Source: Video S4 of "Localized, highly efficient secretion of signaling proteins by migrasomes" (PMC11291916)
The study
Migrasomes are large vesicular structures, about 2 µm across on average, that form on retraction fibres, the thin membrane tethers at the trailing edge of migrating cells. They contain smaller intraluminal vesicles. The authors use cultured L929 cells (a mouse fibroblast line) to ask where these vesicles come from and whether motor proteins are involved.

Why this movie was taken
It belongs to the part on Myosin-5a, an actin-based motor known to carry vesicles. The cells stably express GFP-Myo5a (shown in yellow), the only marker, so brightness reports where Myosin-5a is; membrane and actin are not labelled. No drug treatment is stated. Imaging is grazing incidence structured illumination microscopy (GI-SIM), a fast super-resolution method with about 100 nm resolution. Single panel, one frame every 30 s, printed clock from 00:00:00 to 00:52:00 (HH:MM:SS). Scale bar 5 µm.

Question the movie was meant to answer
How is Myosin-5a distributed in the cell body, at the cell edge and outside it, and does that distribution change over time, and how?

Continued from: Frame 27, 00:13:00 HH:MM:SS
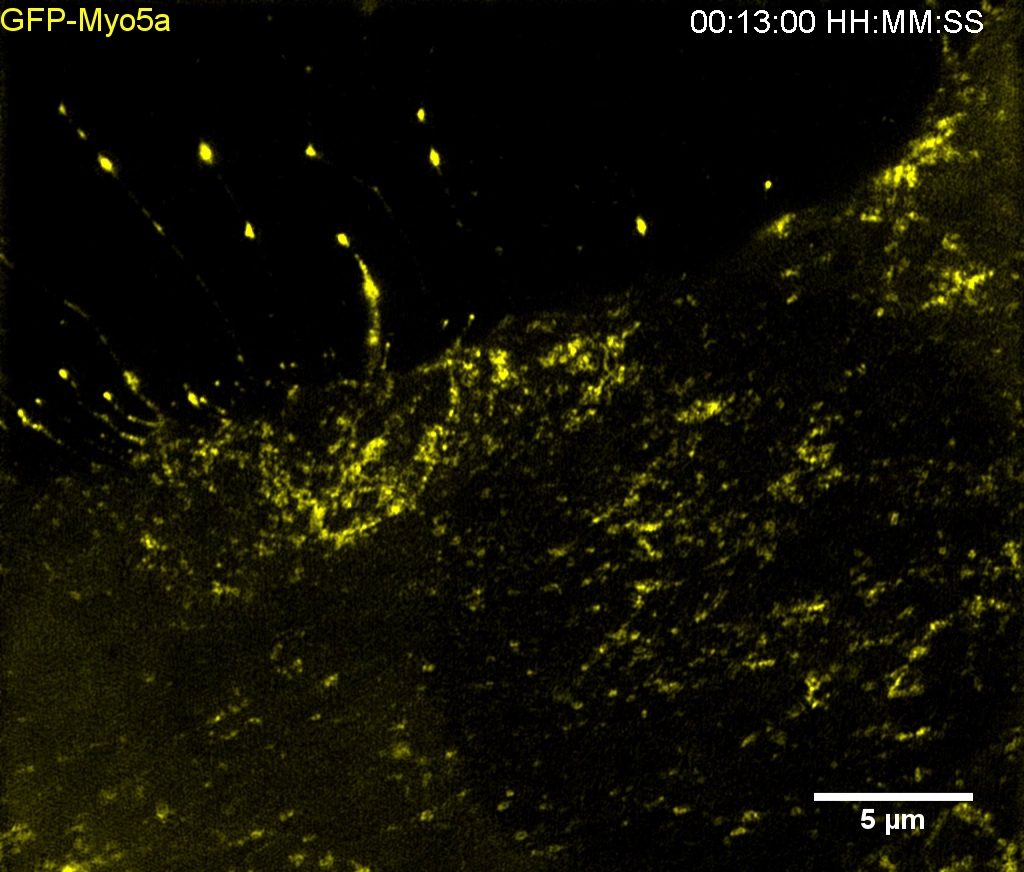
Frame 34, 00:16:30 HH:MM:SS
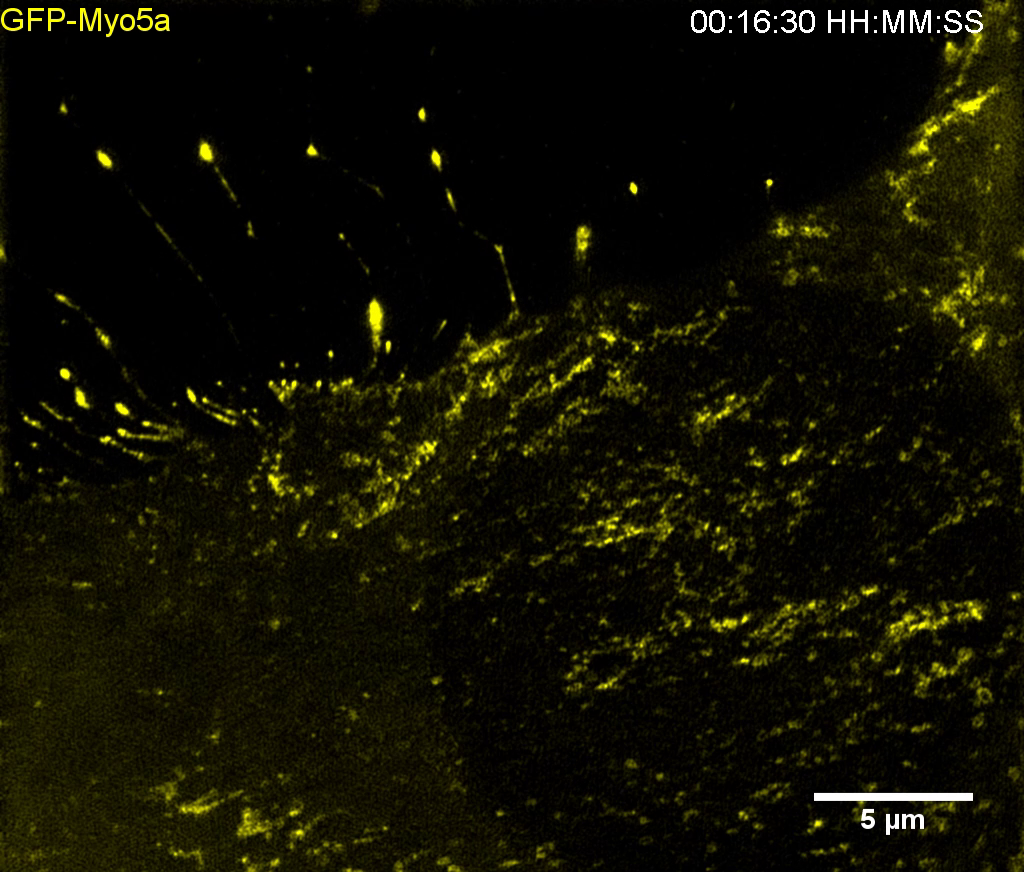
Myosin-5a is delivered far out along one retraction fibre at the left margin in a clear outward burst. The near-root focus stretches after 14:00, and by 15:00 a bright mass sits about 4 µm farther out, reaching the edge of view by 15:30. At about 65 nm/s this is the fastest steady movement so far, and since the motor advances along a fibre that keeps its course, it is probably transported on actin. More foci follow on the same fibre but shift back and forth.

Other cargo slides the opposite way. In the long swelling, motor first leaves for the focus beyond it, which enlarges by 14:00. That mass then moves back about 2.4 µm rootward, mostly after 15:00 (about 20 nm/s), leaving a beaded thread and a weak spot at its former site. This again favours cargo sliding over fibre shortening; actin flow or pulled membrane could drive it.

By 15:00 the fibre with two bright foci is lined to the margin, so they were connected all along. The cellward-moving isolated focus disappears by 13:30, while a small focus reappears close to its original place and brightens. A separate stalked signal extends about 1 µm outward and falls back.

In the cell body, the network near the margin opens into streaks, and deeper clusters align roughly in parallel with them, probably along actin bundles. Puncta persist along the edge between fibre roots.

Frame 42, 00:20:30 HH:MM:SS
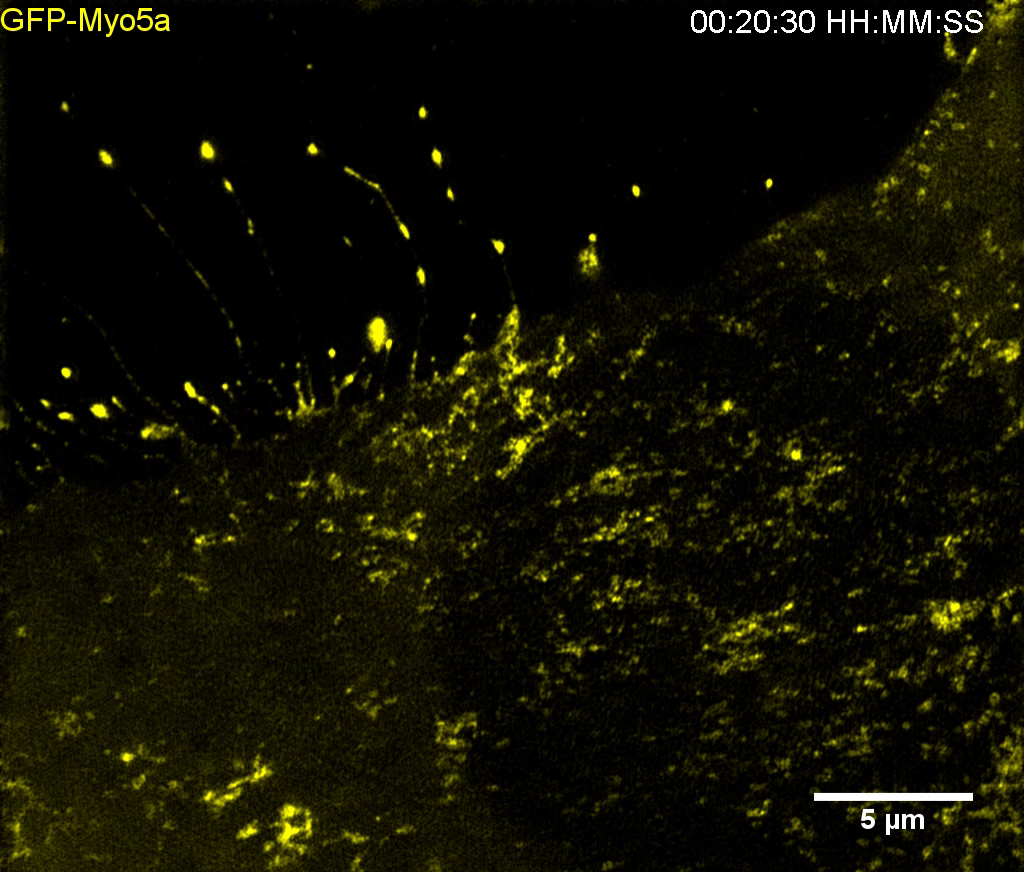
Myosin-5a loads one retraction fibre from its root outward, then condenses into foci. On the curved fibre between the long swelling and the fibre with two bright foci, motor lines only the base at 17:00, reaches well up the shaft by 18:00 and lines most of its roughly 7 µm by 19:00. Two foci then stand out on it by 20:30. This is a clear sign of delivery from the margin, probably along actin.

Retraction, which began at the far left, now spreads along the edge. Between the neighbouring fibre roots the edge draws back about 0.8-1.5 µm while the outer foci stay fixed. Former edge puncta now sit on short stalks, so retraction is probably lengthening the fibres and leaving some motor behind.

The long swelling rounds up and shifts about 0.5 µm cellward. At the left margin, one fibre loses its outer foci by 18:00, perhaps through further transport, inward or out of view, or by leaving the illuminated layer.

In the cell body, the parallel streaks gather into a branched column reaching the root of the two-foci fibre, a possible loading route.

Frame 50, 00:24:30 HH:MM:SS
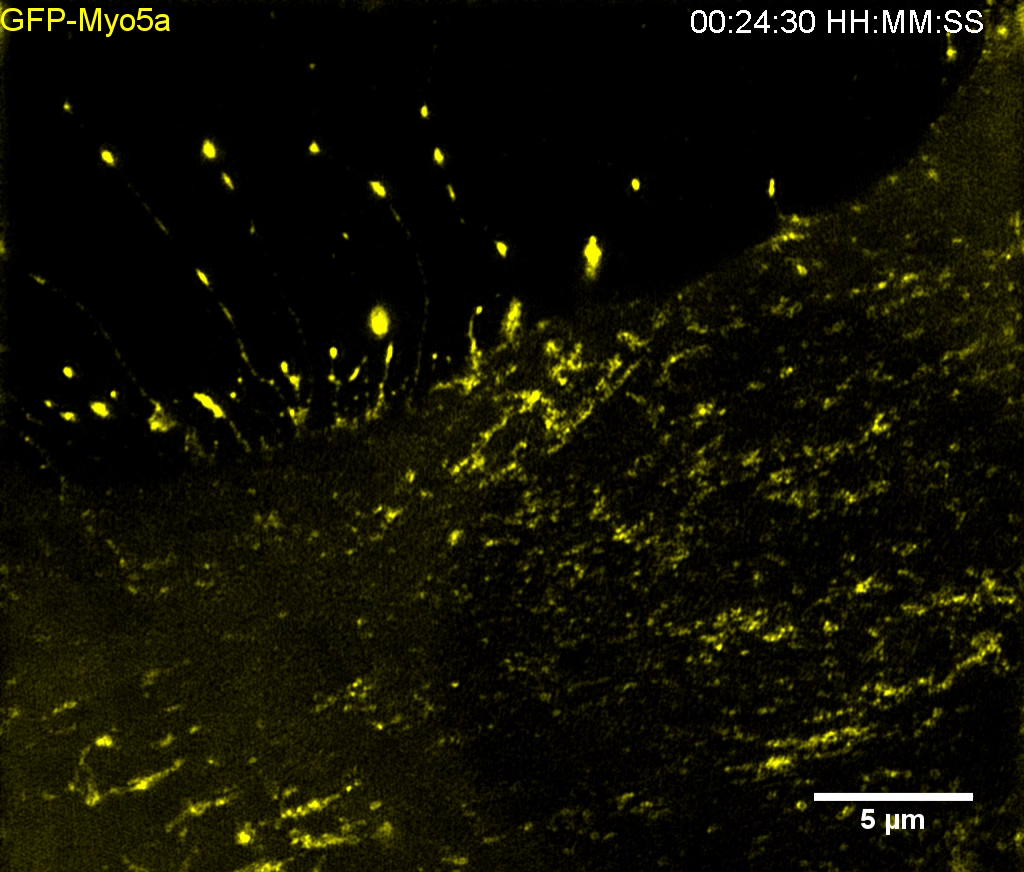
Myosin-5a delivered from the margin is now collecting at fixed points on the retraction fibres. On the curved fibre loaded earlier, the two foci move outward about 1.5-3 µm and, with the streak beyond them, condense into one focus at the bend by 22:00. It then stays for 2.5 min, leaving a faintly lined shaft. Barbed-end-directed motors caught at a local trap, such as an adhesion or membrane swelling, would explain this. A stable mid-shaft focus also forms on the leftmost long fibre by 22:00, and the granular stalked mass compacts and brightens, probably as its vesicles or motors cluster.

The edge keeps receding, most beside the long swelling (about 1.3 µm), so the stalked foci there stand farther out, and the far corner also starts to draw back by about 0.6-0.8 µm. Loading broadens too: a fibre beside the two-foci root is lined for about 2 µm by 24:00. Toward the opposite margin, signal bridges a stationary focus to the cell after 23:00, so this focus also sits on a fibre.

In the cell body, the branched column clumps by 22:30, then becomes roughly parallel streaks by 24:00, while deeper clusters also lengthen and align, probably along actin bundles.

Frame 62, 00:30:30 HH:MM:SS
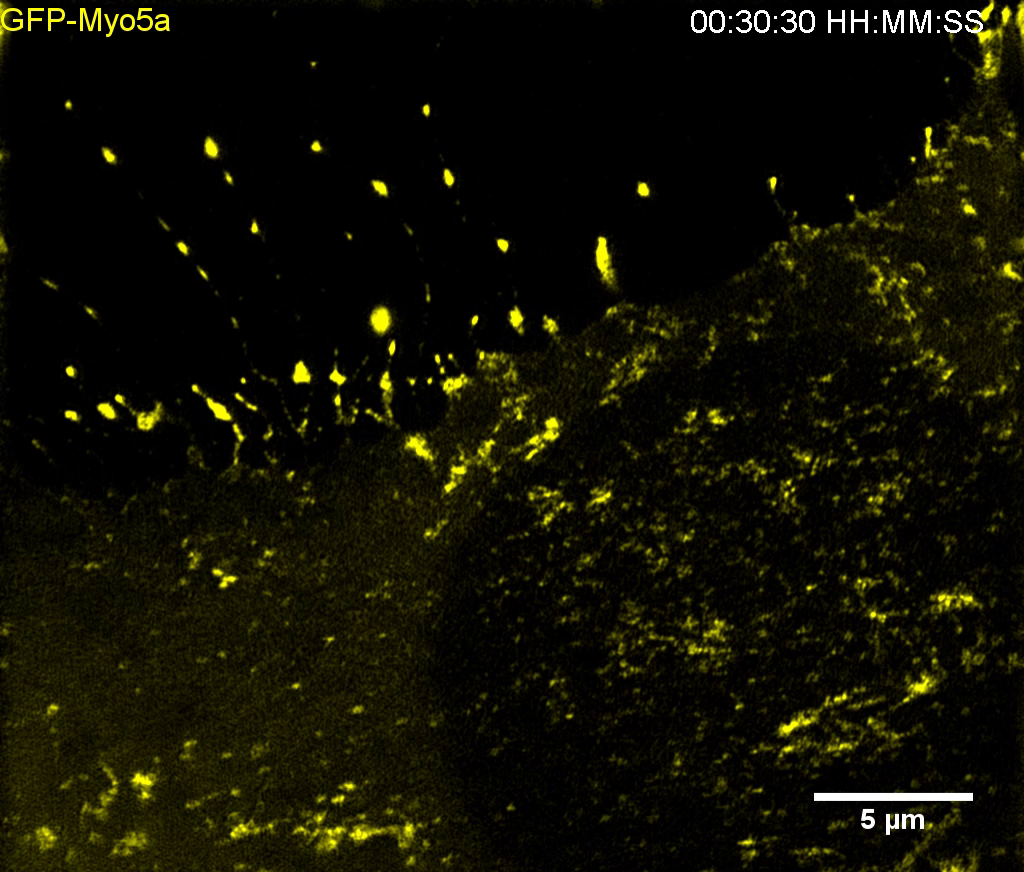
The cell edge keeps drawing back, leaving Myosin-5a outside on new or lengthened retraction fibres. The edge recedes about 1.5 µm between the long swelling and the two-foci root, and about 0.5-1 µm toward the opposite margin, while the outer foci barely move. The streak at the two-foci root becomes a rounded focus clear of the margin, so some motor is left behind by retraction and not only delivered outward. Toward the opposite margin, Myosin-5a lines the edge by 27:30, and stalked foci stand there by 30:30, probably on newly formed fibres.

Outside, the bend focus and long swelling hold position for six minutes, supporting a stable trap. Other cargo still rearranges: two neighbouring foci merge by 28:30, and on the leftmost long fibre the mid-shaft focus stretches and leaves a second focus about 1 µm farther out. The stalked mass repeatedly stretches and compacts.

In the cell body, streaks near the margin pack into a patch by 26:30, open into a network and thin to a few clumps by 30:30. Export could contribute, but local dispersal or movement out of the illuminated layer is equally possible.

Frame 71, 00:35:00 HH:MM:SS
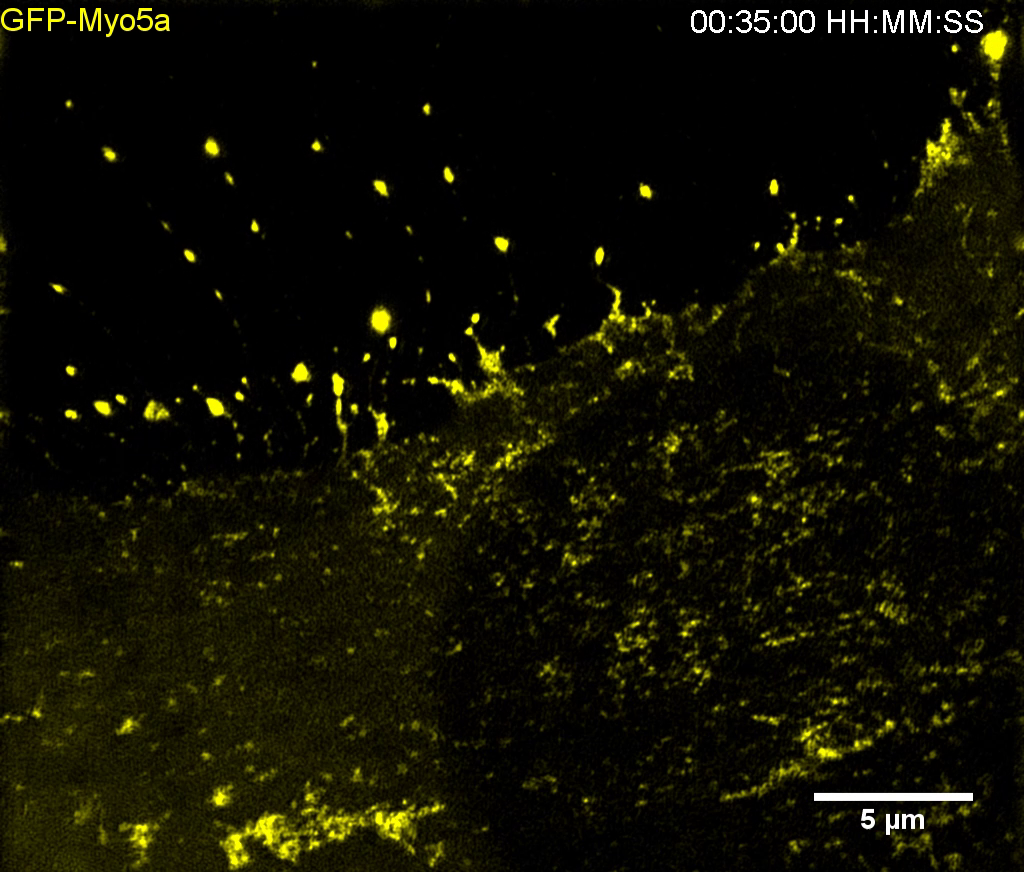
Retraction of the cell edge is leaving more Myosin-5a outside, especially toward the opposite margin. The edge there recedes roughly 1 µm and more near the far corner, where streaky signal gathers into a rounded, stalked focus about 0.8 µm wide, clearest from 33:30. It could be a nascent migrasome, but that needs a membrane marker. Small foci also stand just outside the neighbouring edge.

Myosin-5a also still moves along fibres. The stalked mass reaches the margin at 31:00, and by 32:00 only a small focus remains outside while its root brightens, so much of the cargo probably returned to the cell. On the two-foci fibre, the focus left near the root stretches into a line reaching the outer focus by 33:30, then fades. Motor probably moved outward, though some may have returned. Most distal foci hold position, supporting stable trapping.

In the cell body, clumps near the margin spread into a band parallel to it by 33:00, then thin, while deeper clusters pack into a dense band about 7 µm long, so body clusters keep re-forming rather than simply emptying outward.

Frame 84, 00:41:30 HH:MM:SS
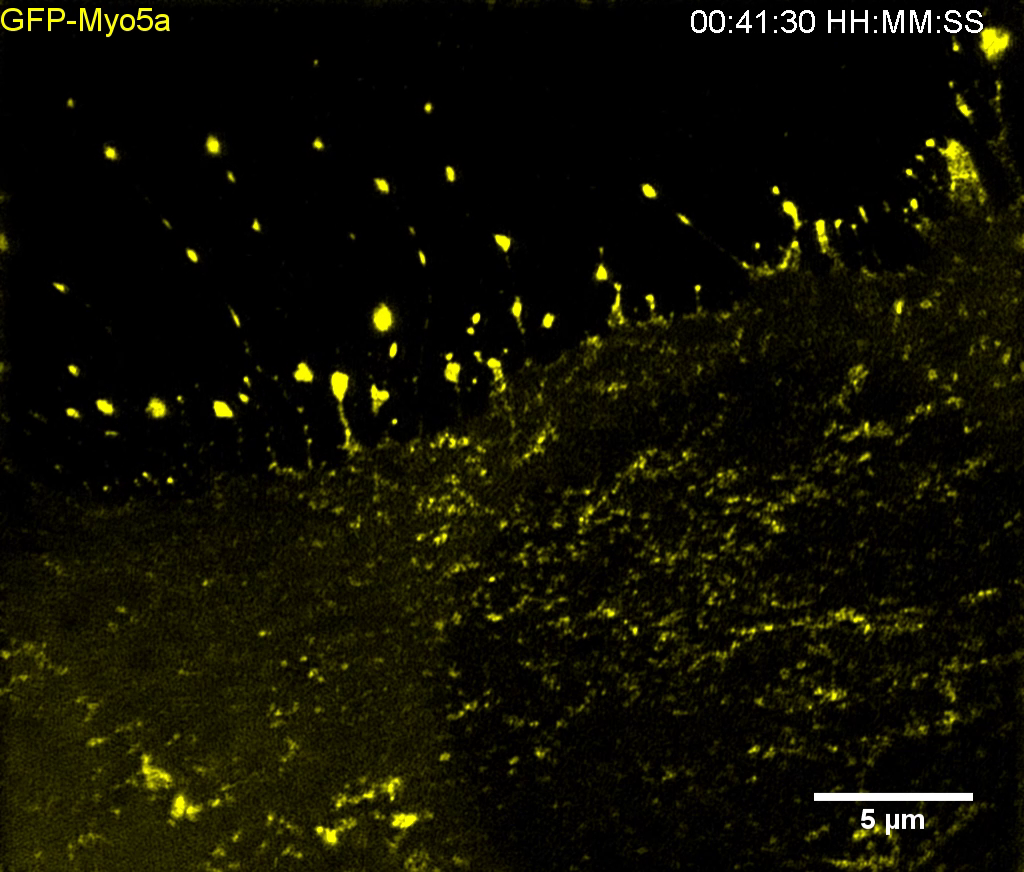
The cell edge keeps drawing back and leaves Myosin-5a outside on a comb of short fibres. Toward the opposite margin the edge recedes roughly 1 µm, and the motor that lined it now sits in stalked foci. Near the far corner, Myosin-5a gathers into a tapering wedge that still points into the cell. The distal foci barely move, so the body is probably pulling away from anchored fibres.

Delivery continues alongside. A faint line joins the isolated focus beyond this margin to the cell by 38:00, and a second focus stands on it by 40:30, probably motor carried outward and trapped. Nearer the left roots, one stalked focus swells and another moves about 0.8 µm outward, while a few others shift cellward, so traffic remains two-way.

In the cell body, the dense band breaks into clumps after 38:00. A separate cluster beside the dim area forms at 36:00, peaks near 37:00 and disperses, showing again that body clusters are temporary. Elsewhere, puncta line up into roughly parallel streaks, probably along actin.

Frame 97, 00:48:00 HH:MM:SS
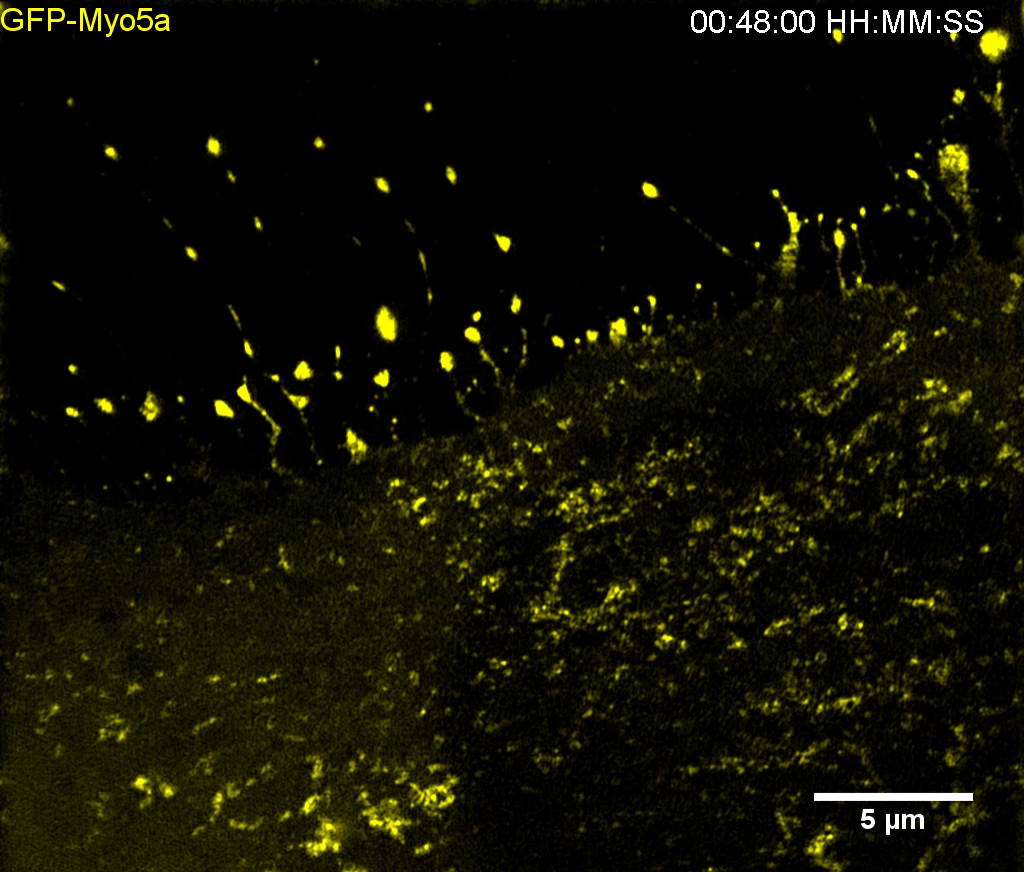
Myosin-5a now sorts in opposite directions on neighbouring retraction fibres. Near the left roots, the large stalked focus slides about 1.9 µm back to the margin, fastest before 43:30. Just beside it, a fibre becomes lined for about 2.5 µm and carries a focus at its outer end by 48:00, probably through fresh loading. Midway along the edge, one focus moves about 1 µm outward, trailing a lined shaft, while another drops back to the margin. Neighbouring fibres behaving so differently argues against whole-cell movement as the sole cause.

Toward the opposite margin, the edge recedes about 0.5 µm, and about 1.5 µm near the far corner, so the wedge is drawn out into a rounded head on a long tail. Beyond it, a focus appears by 45:00 and moves about 1.9 µm farther out by 46:30, apparently outward transport. The second focus I called trapped has dispersed along its fibre, so that capture was temporary.

In the cell body, bands beneath the margin and deeper inside pack by 46:00, then loosen by 48:00.

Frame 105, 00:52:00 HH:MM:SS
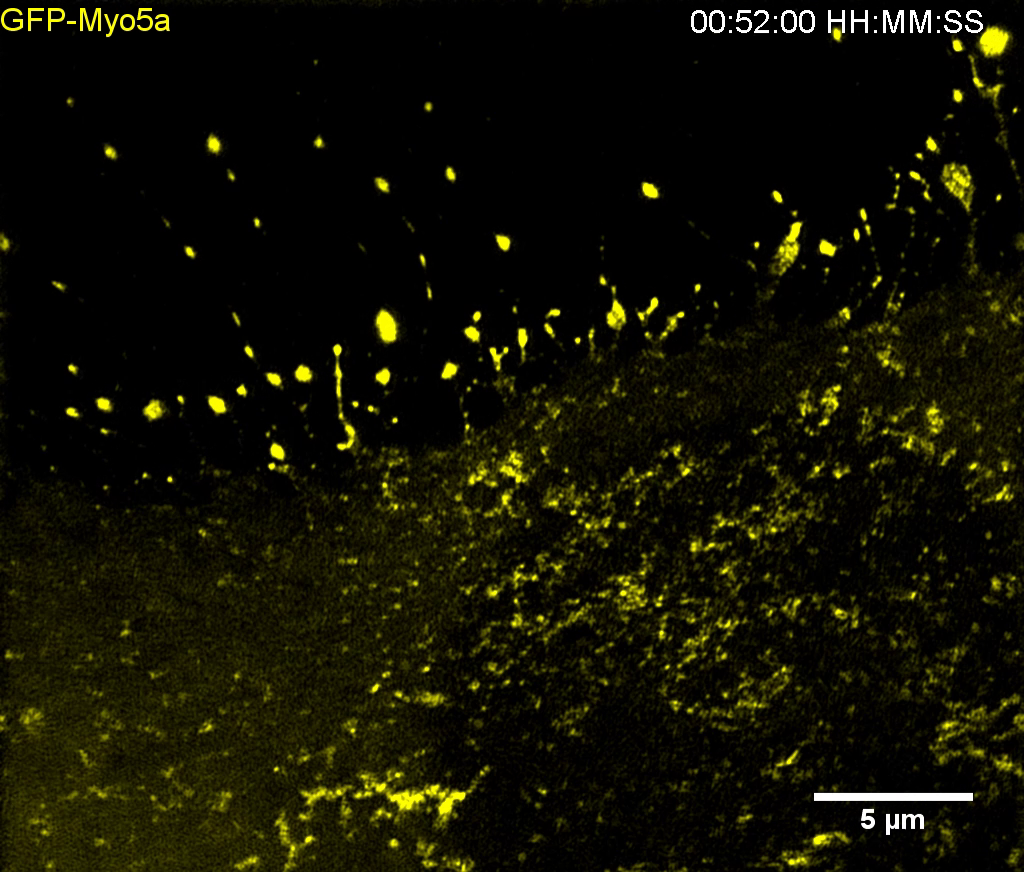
Myosin-5a keeps reversing direction on individual retraction fibres as the cell edge withdraws. The large cargo that had returned to the margin near the left roots goes out again: it stretches after 50:30, and by 52:00 a continuous line about 3 µm long joins a small outer focus. Its front covers roughly 2 µm in the last 30 s (about 60-70 nm/s), similar to the outward burst at the left margin at 14:00-15:00 and the kind expected of motor-driven delivery. The neighbouring lined fibre does the opposite, condensing into one focus near its root. Midway along the edge, motor reaches about 2.5 µm out by 50:00, then mostly withdraws or disperses.

Toward the opposite margin, the edge recedes by roughly 0.6-1.4 µm. The wedge-derived head there narrows and rounds up on its long tail to about 1 by 1.5 µm. It remains granular, possibly vesicles packed inside a swelling, but membrane is unlabelled.

Distal foci have barely moved, so Myosin-5a outside combines stable trapping, two-way traffic and material left by retraction. In the cell body, a deep band tightens again to about 5.5 µm, so body clusters persist as a changing pool.

